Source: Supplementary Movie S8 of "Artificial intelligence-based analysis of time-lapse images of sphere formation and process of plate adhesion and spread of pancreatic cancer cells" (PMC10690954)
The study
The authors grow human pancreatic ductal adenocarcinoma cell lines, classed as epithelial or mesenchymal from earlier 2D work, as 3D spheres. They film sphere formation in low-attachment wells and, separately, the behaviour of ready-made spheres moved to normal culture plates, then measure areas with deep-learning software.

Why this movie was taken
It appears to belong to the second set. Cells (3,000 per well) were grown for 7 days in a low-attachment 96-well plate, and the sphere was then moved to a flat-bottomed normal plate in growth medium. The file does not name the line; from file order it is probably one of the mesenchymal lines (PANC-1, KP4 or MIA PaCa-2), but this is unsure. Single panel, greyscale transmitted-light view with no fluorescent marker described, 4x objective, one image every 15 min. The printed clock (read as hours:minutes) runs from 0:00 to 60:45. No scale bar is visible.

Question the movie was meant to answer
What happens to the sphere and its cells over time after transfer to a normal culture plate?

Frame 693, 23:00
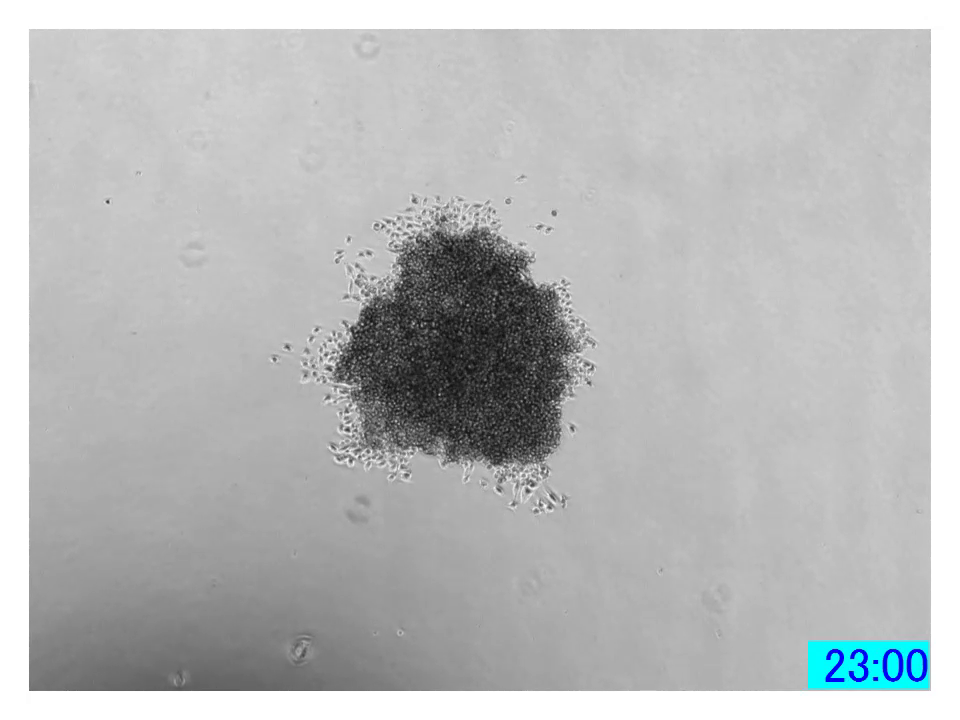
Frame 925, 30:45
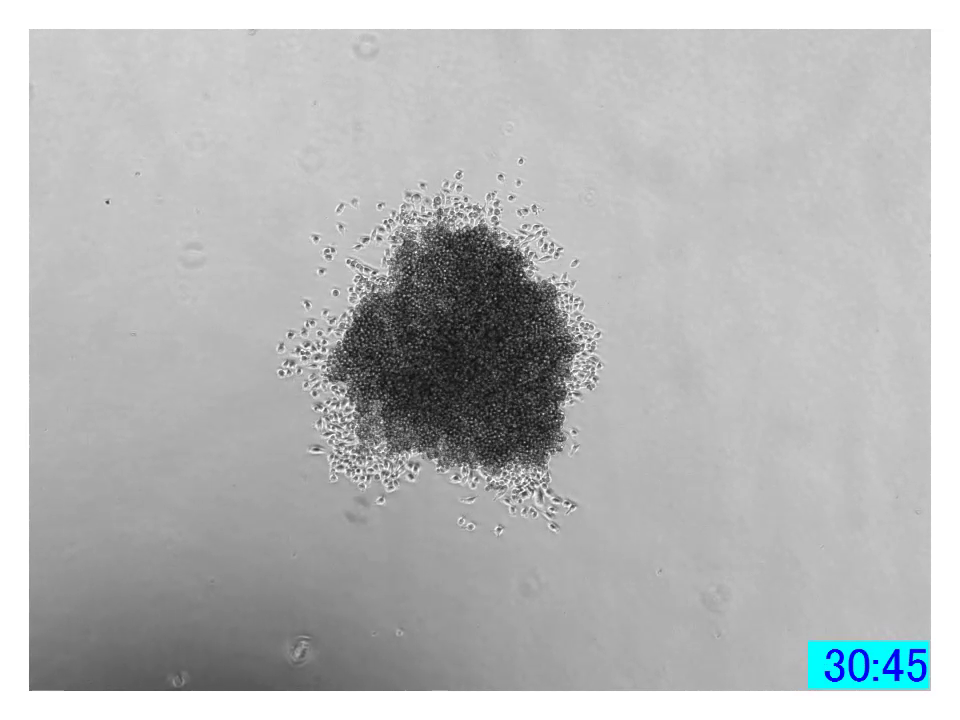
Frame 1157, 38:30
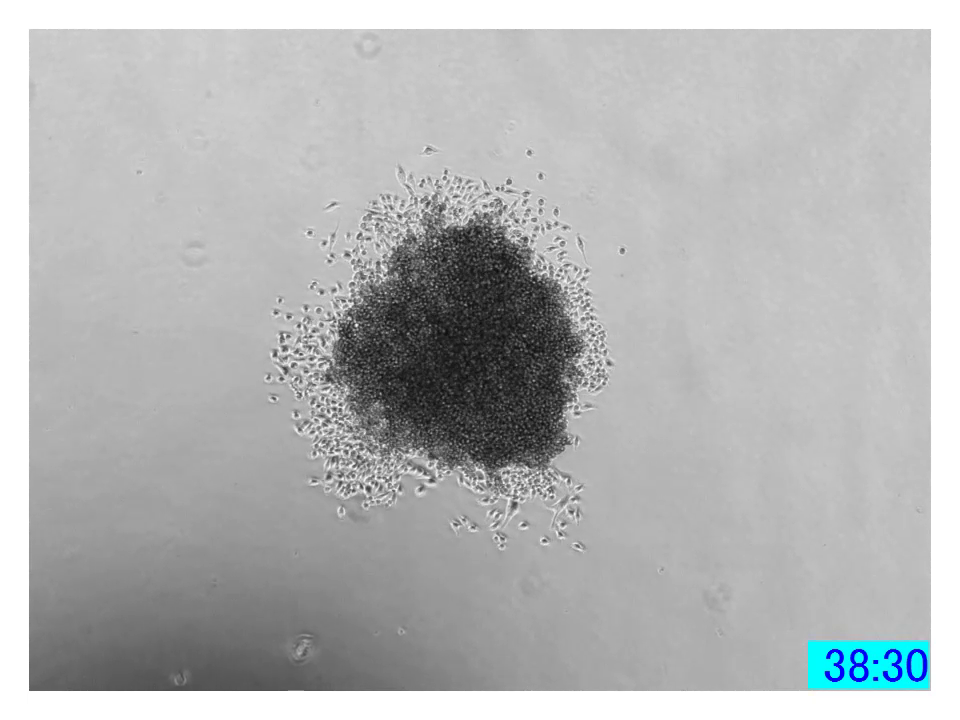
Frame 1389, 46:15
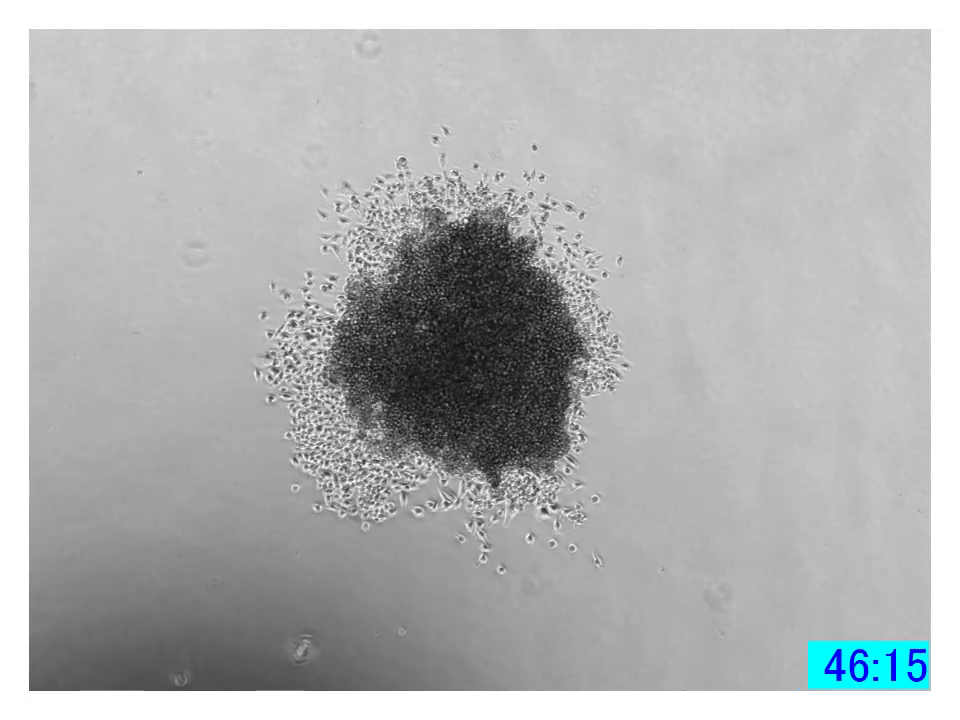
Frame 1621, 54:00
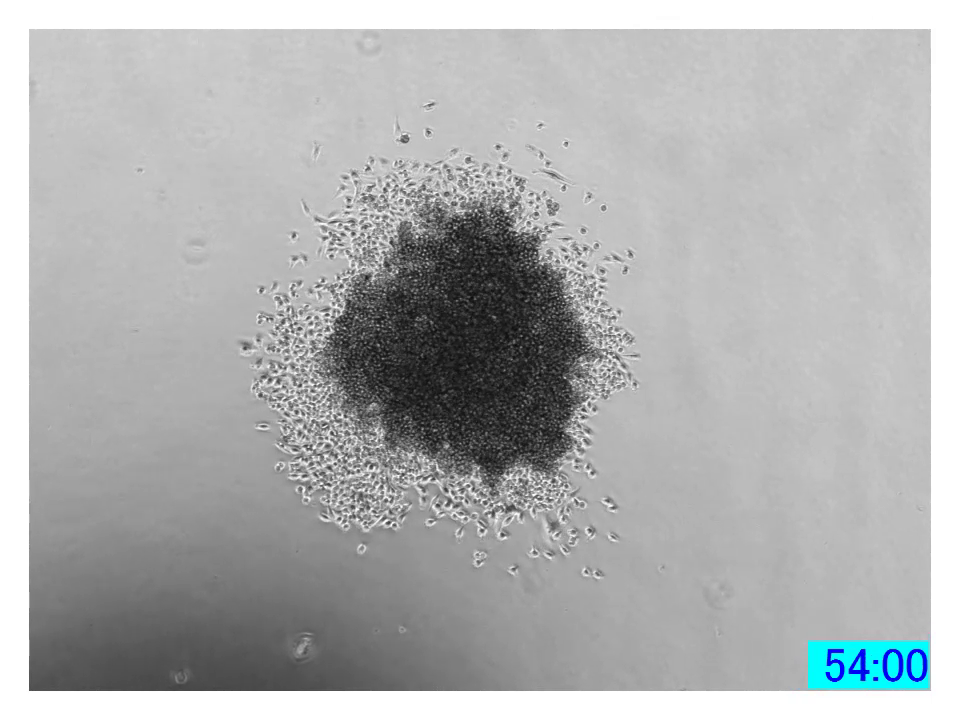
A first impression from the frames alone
The aggregate sheds migrants for 60 h yet grows wider and more opaque. Frames show: the dark footprint ends about one and a half times its starting area (measured in earlier notes), and its centre transmits less light, although a broad belt of cells has left it. Established knowledge: an aggregate that only slumps or wets the plastic should thin and lose footprint-normalised opacity as cells leave. Inference: growth inside the mass probably more than replaces losses, making it a self-renewing source. Crawlers may also climb back onto the edge, or the mass may contract vertically and become denser. The slowly growing illumination shadow weakens the opacity part but not the area part.

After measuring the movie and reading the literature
Tumour clump widens and darkens while shedding cells
In one 60-hour movie, a clump of pancreatic cancer cells on a culture plate lost many crawling cells yet came to cover about half as much ground again and let through less light; continued cell division is the simplest explanation but was not tested.

No test of cell division or volume is possible here, so the cause stays inferred. What can be seen, in one sphere, is this. Over 60 h the dark footprint grows about one and a half times (x1.54 at a fixed grey level; x1.42-1.50 after background normalisation), while the belt of crawling cells around it expands severalfold. Widening starts after about 6 h.

The mass also lets through less light. Transmittance in a fixed core falls from 0.26 at 6 h to 0.20, and summed optical density rises x1.57. The creeping shadow changes the background by only 1-8%, against 28% in the core. Every zone darkens, not only the centre and right. But the darkest pixels hardly change; what disappears is the bright sparkle of refractile cells. Sections in Figure 3 show these spheres loosely packed at transfer, so closing gaps may explain part of the darkening.

A fixed number of cells spread over more plastic should look brighter, as in epithelial Video 6, whose site brightens from 61.5 to 102.3. Texture dilates in the deep zone after 8 h, though more slowly than at the rim, which does not favour migrants merely climbing back. The simplest account is division in serum medium plus adhesion-driven spreading, about 65%.

The comparisons are not all kind to this. The joint finding repeats in 0 of 5 other movies. KP4-like Video 7 widens only by a threshold-dependent amount and its core does not darken. Low-attachment, MIA PaCa-2-like Video 4 keeps a flat footprint for ~45 h, and its relative brightness shows no clear growth signal; it is younger, in a round well and at higher magnification. Adhesion or a flat floor probably matters for the widening. 'Self-renewing source' goes beyond the data: no exiting cell was traced to a division.

The paper already plots the area part. Figure 7 shows the MIA PaCa-2 sphere band rising from about 0.8 to 1.2 mm2, mean of three spheres, although the text calls sphere area in mesenchymal lines 'almost constant'. Figure 6 shows a differently shaped sphere doing the same. Opacity and internal growth are not discussed. Ovarian spheroids on plates (PMC9884807) already combine growth and outgrowth, tested with an inhibitor, though there the bulk may not respond. A dividing line that grows while shedding is expected. What remains is small: a whole-mass darkening in one sphere, and a caution that 'almost constant' understates the authors' own curve.

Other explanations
1. Optical change without added mass (gaps closing, fewer refractile outlines, dying cells scattering more, focus): ~25% as the main cause of the darkening. For: bright tail shrinks with the dark floor unchanged, texture halves, loose packing in Figure 3. Against: mean falls, which blur alone does not do; area rises independently; packing should shrink the footprint unless the base spreads too.
2. Spreading (wetting) without growth: ~10% alone, likely as a partner for the widening. For: flat footprint in low-attachment wells, and widening begins after a lag. Against: mean OD rises; the clear slumping case, Video 6, brightens.
3. Migrants climbing back, or piled belt counted as aggregate: <10% as main cause. For: rim dilates faster than the deep zone; pale ragged lower-left edge. Against: uniform darkening and deep dilation.
4. Illumination shadow: <5%; 1-8% background fall against 28%.
5. Vertical contraction of a fixed mass: unlikely alone, since attenuation follows cells per unit area, which would fall (established reasoning), unless scattering per cell rises.

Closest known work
Nearest opened for the result itself: PMC10690954 (source). Same experiment; it plots the area rise, so only the darkening and its spatial pattern are left as new, in one sphere.
Nearest opened elsewhere: PMC9884807 (selected passages). Ovarian cancer spheroids plated on dishes; outgrowth relies mostly on proliferation in one line, on proliferation plus migration in the other, and cycloheximide reduces outgrowth and flattens spheroids. Same question with an inhibitor; different cells. It suggests proliferation may rise only at the adhesion site while the bulk does not respond, which counts against growth throughout the mass.
PMC10875056 (opened, selected passages): MCF7 spheroid area grows in collagen while cells spread out; gel, not plastic.
PMC5691206 (opened, selected passages): aggregates spreading on adhesive substrates with a surrounding monolayer; no growth balance in the passages read.
PMC8786869, PMC7455028 (search abstracts only): spheroid growth and its internal structure.

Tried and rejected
Illumination shadow as cause (rejected). Darkening confined to centre and right (rejected). Motion at ~64 min spacing (noisy), replaced by ~32 min with synthetic controls. KP4 opacity as control (core near black, in a shadow; no darkening seen). Video 4 brightness as a growth control (depends on normalisation). Absolute areas not used: a rough scale-bar conversion did not match the plotted mm2; ratios only. Cells and mitoses were not counted.

